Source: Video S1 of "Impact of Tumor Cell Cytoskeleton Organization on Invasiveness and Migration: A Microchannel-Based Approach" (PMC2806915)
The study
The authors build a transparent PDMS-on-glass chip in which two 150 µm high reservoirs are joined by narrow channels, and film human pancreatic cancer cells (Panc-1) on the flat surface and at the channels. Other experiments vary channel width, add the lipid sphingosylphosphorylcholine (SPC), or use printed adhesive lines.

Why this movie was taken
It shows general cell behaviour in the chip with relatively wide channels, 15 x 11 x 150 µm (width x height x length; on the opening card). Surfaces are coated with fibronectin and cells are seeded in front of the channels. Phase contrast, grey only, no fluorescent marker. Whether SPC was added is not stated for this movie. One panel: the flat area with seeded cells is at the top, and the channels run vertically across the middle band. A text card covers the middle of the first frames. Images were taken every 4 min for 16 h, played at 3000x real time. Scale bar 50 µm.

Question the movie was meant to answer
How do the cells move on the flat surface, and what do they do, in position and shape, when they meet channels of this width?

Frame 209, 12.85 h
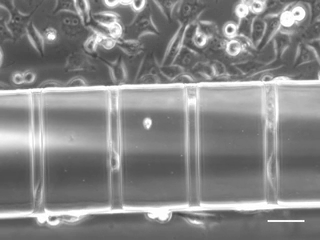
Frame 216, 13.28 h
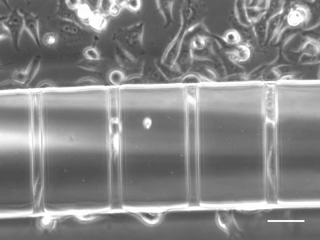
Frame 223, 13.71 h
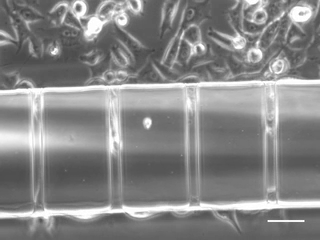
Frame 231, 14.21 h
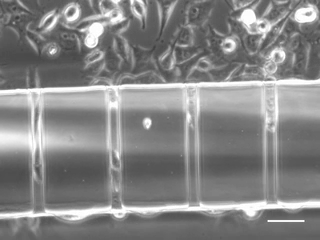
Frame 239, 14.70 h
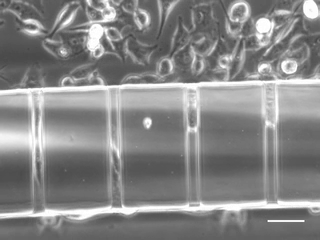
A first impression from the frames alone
Completed forward crossings stop after about 12.3 h and channel traffic turns back or stalls. Seen: cells emerge into the far reservoir repeatedly between about 5.8 and 12.3 h. Afterwards I find no completed crossing that started from the seeded side. The first channel's cells withdraw, the second carries cells toward the seeded mouth, the third advances slowly and slips back, and the fourth's edge parks near its entrance while a far-side entrant comes and goes. Inference: this is a population-level change that the individual notes do not state. Possible causes are opposing cells now available in the far reservoir, loss of an initial density or solute difference, changed medium or matrix, or chance among a few cells.

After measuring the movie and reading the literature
Channel traffic stops being one-way after twelve hours
In one movie of four channels, eight pancreatic cancer cells clearly crossed one way in the first 12 hours and none clearly did in the last 4, when net movement reversed in three of the four channels for a cause this movie cannot settle.

The cause cannot be tested in this movie, and the one proxy I could run, whether cells retreat more when the channel ahead is occupied, agreed in only two of four channels. What follows is a description of one field of four channels.

Panc-1 cells were seeded on one side. Eight cells clearly leave into the far reservoir between about 4.9 and 12.1 h, and none clearly does in the last 4 h. The first 20 frames are a frozen card, so the reader's 12.3 h is nearer 12. One event is unresolved: the long-parked cell of channel 1 empties into the far mouth at 13.3 h and a cell climbs back within minutes. It may be a late crossing followed by re-entry, so 'stop' is too strong.

The change in direction is firmer than the exits. Forward and backward channel-frames go from 378/28 to 95/116. Motion slowed in four of four channels and reversed in three, weakly in channel 4; channel 3 stayed net forward. Shift nulls give P = 0.005-0.007, and 0 of 3000 when counted from the first exit with the cut scanned. Against this, cells in a channel are not independent, transits last about as long as the silent window, and an exit gap that long anywhere has P = 0.34.

The plainest reading, about even odds, is that the far side is no longer empty and cells sometimes turn. Far-strip coverage rises from zero to 13-19%, far-side entrants appear in two, possibly three, channels, and one forward cell in channel 2 turns after meeting one. Yet coverage and velocity both simply trend with time, and their link vanishes on detrending. A cell in channel 2 turns with the far mouth visually empty, and channels 3 and 4 stall over empty channel. Random repolarisation is known (PMC3112217). A fading self-made gradient remains possible but unmeasured (PMC5578429), as do chance and jamming.

Other movies supply only single related events: a cell heading to the crowded chamber in S3 and a retreat in S2.

The paper classes turning cells as 'invasive' and excludes those still migrating at 16 h, but no figure plots direction or crossings against time. What is left as new is a small descriptive case, useful as a caution that early one-way transit in one-side-seeded chips need not mean directed migration.

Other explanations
1) Chance among few cells and right-censoring (about 25%). For: 8 exits; transits about 40 to >100 frames against a 57-frame window; any-gap P = 0.34; ch3 unfinished. Against: shift-null P = 0.005-0.007 and 0 of 3000, though for one field.
2) Decay of a self-made solute or density cue (about 15%). For: precedent in other cells (PMC5578429); turns without visible contact at f206; backward motion over empty channel in ch1 and ch4. Against: no solute measured, seeded side still crowded at the end (image s.d. 40-41), ch3 stays net forward.
3) Jamming by leaders parked near a mouth (about 10%). For: ch4 front parked from ~f154, ch1 far-end cell parked ~80 frames. Against: ch4 still passed a cell at f180-191, and parking predates 12 h.
4) Imaging artefact (<1%): walls static, no jump in frame differences after the card.
Residual flow is unlikely: Methods state no flow applied, and the earliest cells moved slowest.

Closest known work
Nearest: PMC3112217 (opened, passages read): cells in microchannels, 15 um at the wide end, either permeate or repolarise, and random repolarisation is acknowledged. Differs: tapers, cells interacting with other cells ignored, no time course in the passages read. Left as new: only the description of one-way traffic becoming balanced then reversed in a one-side-seeded Panc-1 chip, in one movie.
PMC3773336 (opened, passages read): 1D head-on collisions give reversal, sticking or walking past. Differs: neural crest cells on open lines.
PMC6412509 (opened, passages read): myoblasts cross spontaneously from seeded to distal chamber, counted at 24 and 48 h. Differs: endpoint counts, no return traffic in the passages read.
PMC5578429 (opened, passages read): review of self-generated gradients whose bias weakens as they flatten. Differs: no channel chip; no gradient measured here.
Abstracts only: PMC5161303 (collision model), PMC6510777 (T cells in packed channels).
The searches made found no report of this time course; they match titles and abstracts only.

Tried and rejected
Exit times as a rate test: too few events. The f224-226 emergence under ch4 as a late forward crossing: rejected, that cell came from the far side at f199-201. Channel occupancy ahead as predictor of backward motion: 2 of 4 channels agree, 2 disagree. Far-strip coverage as cause: no relation after detrending. ch2 f212-228 as bounce versus passing: undecided without labels, the kymograph X favours passing. Micrometre totals in a check are arbitrarily scaled and unused. S2 kymographs missed the channels and are not counted as absence.

